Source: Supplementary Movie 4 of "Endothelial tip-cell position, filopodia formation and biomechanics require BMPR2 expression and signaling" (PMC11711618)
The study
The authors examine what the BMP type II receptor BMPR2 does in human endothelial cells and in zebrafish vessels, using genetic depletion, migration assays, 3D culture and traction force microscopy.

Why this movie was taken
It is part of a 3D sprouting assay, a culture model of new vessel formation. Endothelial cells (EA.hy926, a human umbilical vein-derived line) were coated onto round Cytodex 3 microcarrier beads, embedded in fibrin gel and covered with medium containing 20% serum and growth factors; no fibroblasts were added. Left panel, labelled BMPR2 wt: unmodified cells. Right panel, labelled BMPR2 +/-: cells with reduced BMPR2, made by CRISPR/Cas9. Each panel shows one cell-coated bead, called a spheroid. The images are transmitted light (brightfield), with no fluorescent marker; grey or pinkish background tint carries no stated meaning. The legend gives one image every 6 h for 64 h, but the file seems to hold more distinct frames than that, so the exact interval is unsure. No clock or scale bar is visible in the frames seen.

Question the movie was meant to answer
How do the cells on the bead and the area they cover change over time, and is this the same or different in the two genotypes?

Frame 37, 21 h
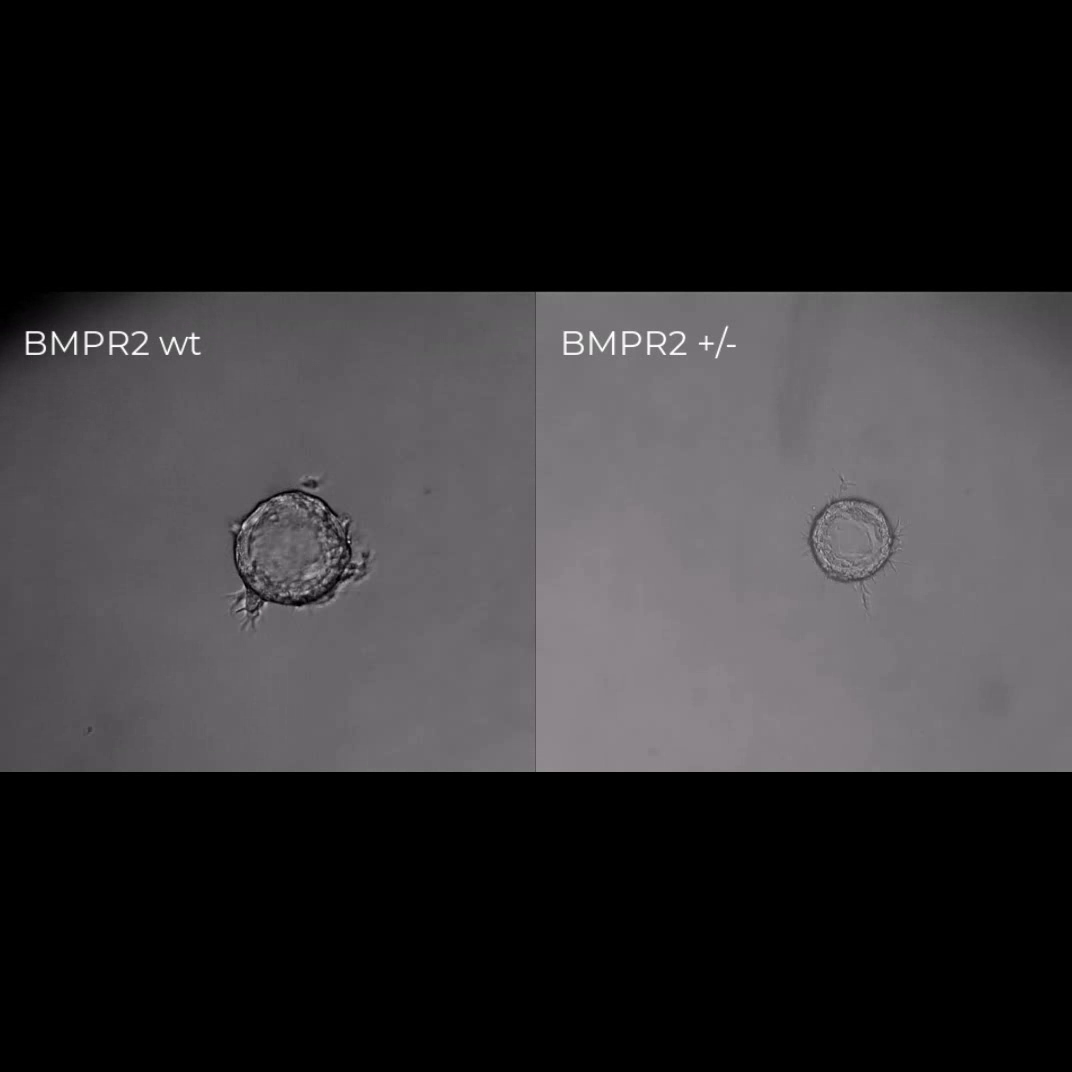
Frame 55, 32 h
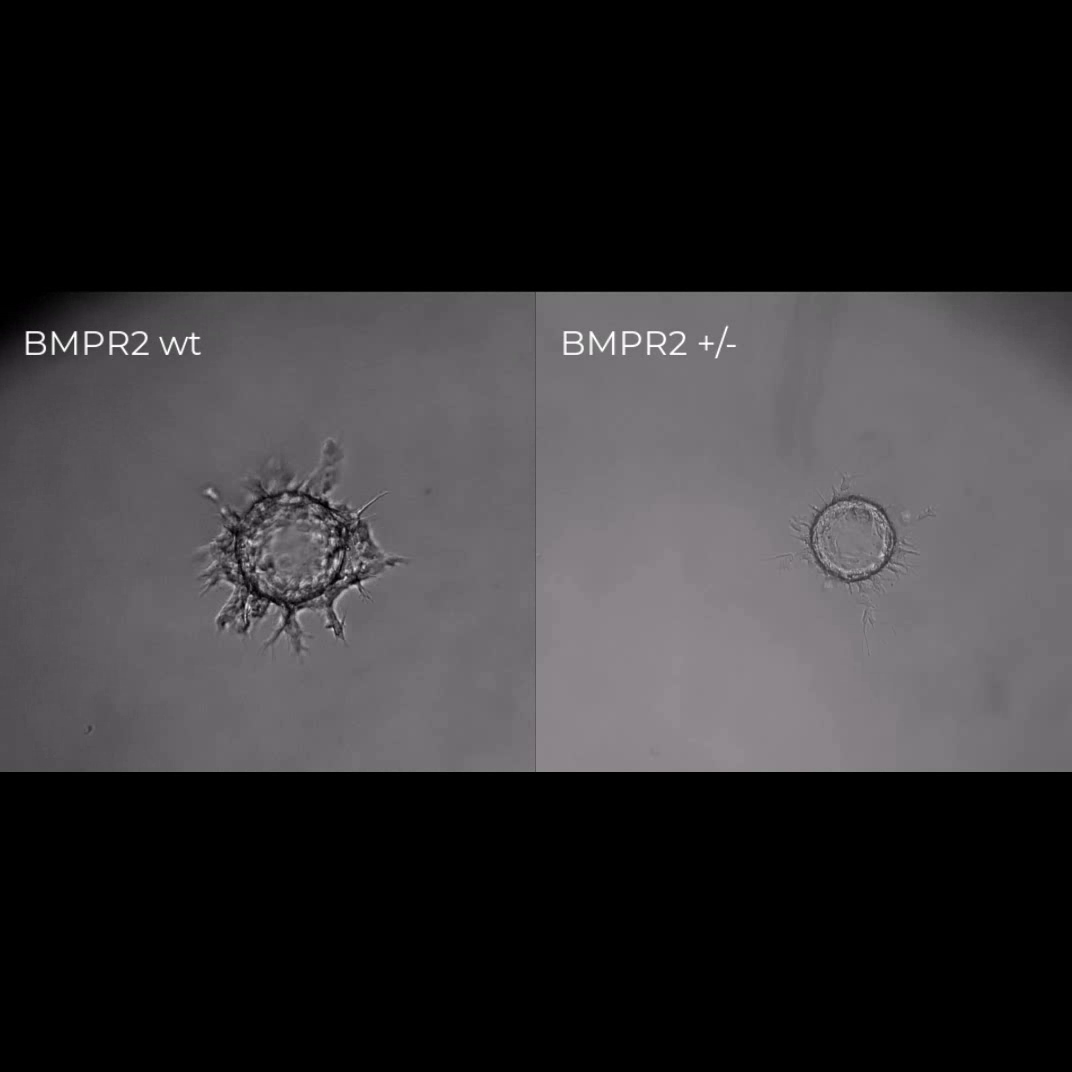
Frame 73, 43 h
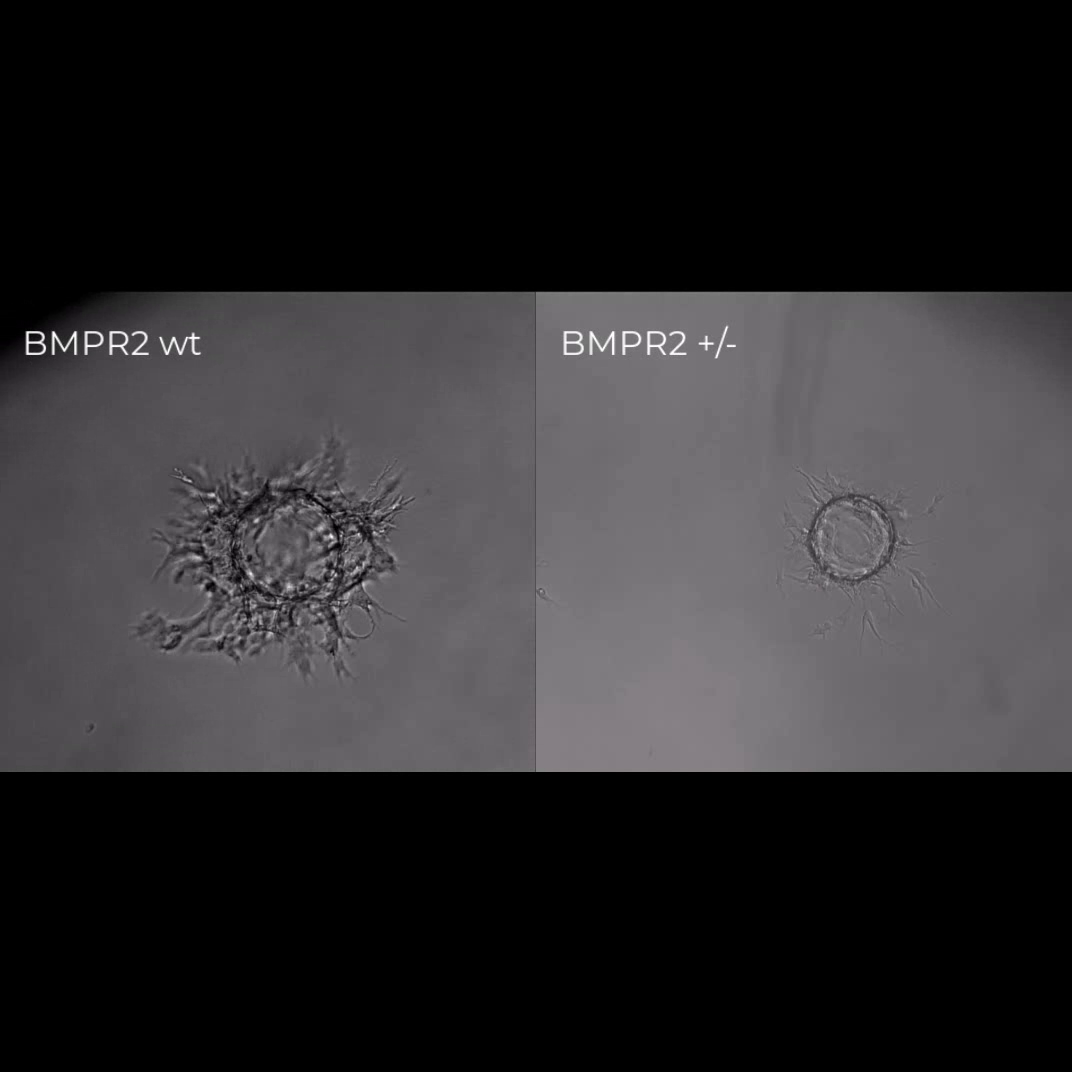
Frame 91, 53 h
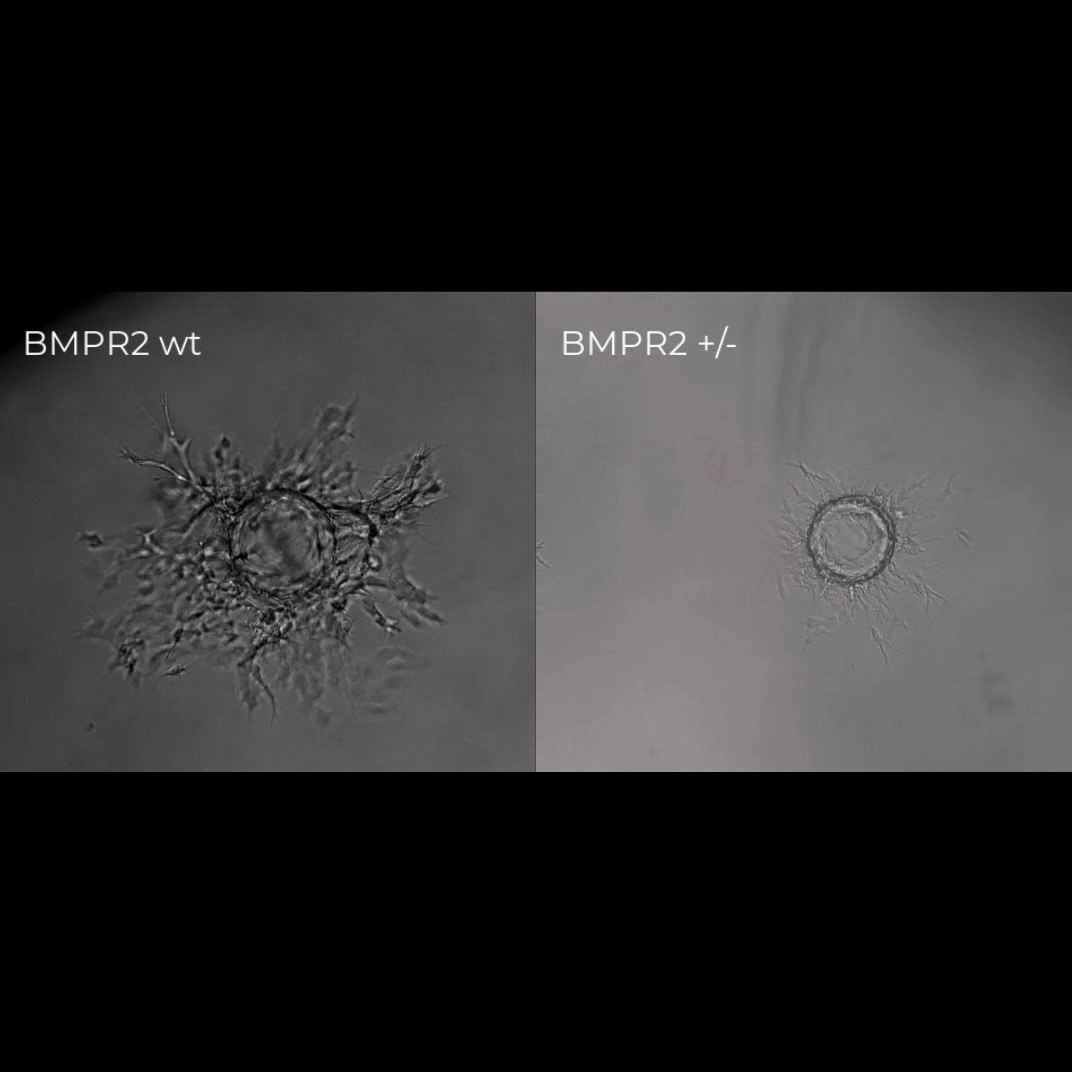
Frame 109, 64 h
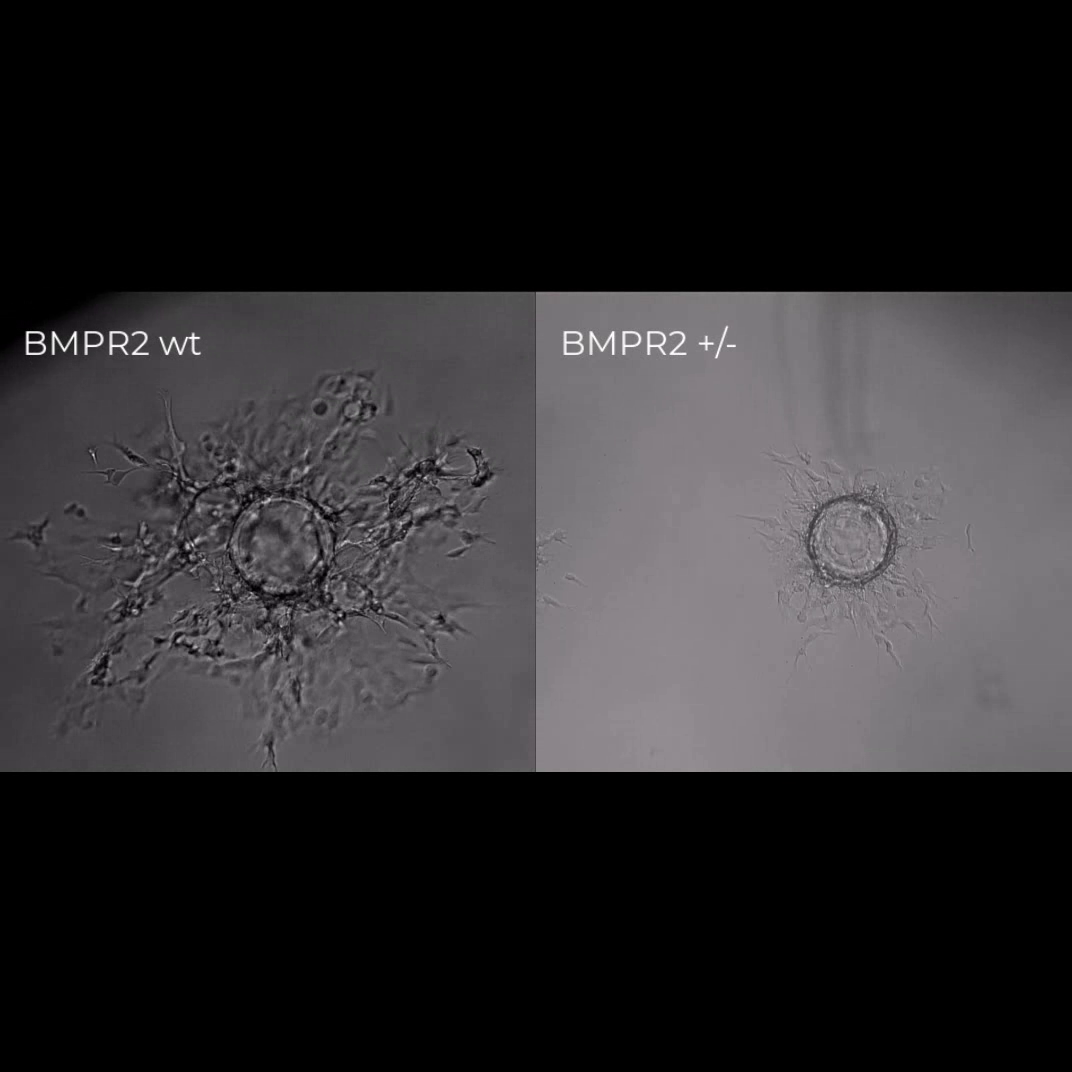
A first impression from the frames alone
The BMPR2 +/- front stalls at a nearly fixed radius while the shell behind it keeps filling. Seen: from 43 to 64 h the furthest mutant cells and processes stay at roughly 2.5-3 bead radii from the bead centre (by eye), although slender cells keep appearing between them on all sides. Over the same time the wild-type reach goes from about 3.3 to about 5 radii. Until 32 h the mutant reach was as good or better. So the defect looks like a ceiling on sustained advance rather than a slow start or a uniformly lower speed. Inference: mutant cells may extend and shorten without net displacement, may lack followers to anchor or push them, or may degrade too little fibrin to go beyond the length of a single cell process. Alternatives are a smaller bead with fewer cells, and cells climbing out of the focal plane.

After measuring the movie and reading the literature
Mutant vessel front is slow, not stopped
On the one bead filmed, blood-vessel cells with less BMPR2 kept spreading outward on most sides until the end, only more slowly than normal cells, so there is no fixed outer limit, although some of the leading tips wavered late.

Endothelial cells on a bead invade fibrin led by tip cells. The reader proposed that cells with reduced BMPR2 reach a nearly fixed radius after 43 h while the space behind fills, a ceiling rather than a lower speed.

First, what cannot be tested: there is one bead per genotype, the mutant bead is about a quarter smaller, there are no z-stacks, and no other opened movie has a mutant-only bead. No mechanism is tested here. The 109 frames hold 19 distinct images, so the claim rests on seven.

I measured the furthest texture in 36 sectors at three thresholds. Infilling is real: mutant texture outside the bead triples from 43 to 64 h. The fixed radius is not. The maximum goes from 63 to 96 px from the surface (2.5 to 3.3 radii from the centre), and 29 of 36 sectors gain more than 5 px, with 5 flat and 2 losing. Maximum and mean speeds are similar before and after 43 h (1.22 and 1.38; 1.06 and 0.93 px/h), while wild-type mean speed rises (2.45 to 3.85 px/h), also at 40% contrast. When I planted a stall by freezing the front at its 43 h position and letting the inner shell fill, the same code returned a maximum slope of 0.01 px/h. A real stall would have been detected.

Several measurements go the reader's way. The top six sectors slow from 1.63 to 1.05 px/h, a change whose bootstrap interval excludes zero at one of three thresholds. Of the 8 sectors leading at 46 h, 4 gained more than 5 px, 3 were flat and 1 lost. From 57 to 64 h, 17 of 36 sectors were flat. The faintest tips stand at 3-3.5 radii by 46 h and hardly pass it. That is wavering of some leaders, not a stalled front.

The paper agrees. Fig. 3b plots maximum tip-cell distance over 60 h; the mutant curve lies below wild type from about 24 h but climbs to about 190 um (method). Fig. 2e scans a mutant sprout about 290 um long. The text says wild type gains elongation speed at about 24 h relative to mutants.

Slowing of bead sprouts without BMPR2 change is known, but from day 6-7 (PMC10849774). I conclude that the observation is partly right, the ceiling is not supported, and the slow mutant front that remains is already in the source paper.

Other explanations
1. True ceiling (one cell length, no followers, weak fibrin breakdown). For: 4 of 8 sectors leading at 46 h do not gain more than 5 px by 64 h; faint tips stay near 3.3-3.5 radii. Against: 29 of 36 sectors gain, planted-stall control, Fig. 3b without a plateau, Fig. 2e sprout of about 290 um. About 7%; mechanism untested.
2. Smaller bead with fewer cells. For: radius about 41 against 54 px. Against: in Movie 5 the smallest bead advances 78 px and a larger one 68 px, but these are mosaics with centres estimated by eye. About 35% as a contributor to the low speed; not separable here.
3. Focus and contrast hiding far mutant cells. Wild type at 40% contrast keeps its pattern, so contrast alone does not create a stall; out-of-plane cells cannot be excluded. About 20% as a contributor.
4. Held frames mimicking a pause: excluded, every 3.6 h image is new in both panels.

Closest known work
Nearest: PMC11711618 (source, opened): same cells and assay, front distance and area against time; same slow mutant front, no plateau. Nothing is left as new except possible late wavering of leaders in one bead.
PMC10849774 (passages opened): HUVEC on beads in fibrin, furthest-tip distance over 14 days, slowing from day 6-7; no BMPR2, and much later.
PMC5636702 (passages opened): ALK2/ALK3 silencing in HUVEC spheroids, 24 h end point in Matrigel, no kinetics seen.
PMC6927666 (abstract only): BMPR2-deficient endothelial cells, raised TGFb responses and altered mechanics; no front kinetics in the abstract.

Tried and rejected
A first coarse segmentation picked up compression blocks, shading and a streak, and its radius included a halo. In a check the wild-type maximum was contaminated by the panel border; corrected in a check, where wild-type texture beyond 75 px is masked before 36 h (so capped there). Labels and a dark spot were masked. A held-frame artefact was rejected. Correction to my first report: of the 8 sectors leading at 43 h, 6 gained 5 px or more and 2 fell by about 4 px.

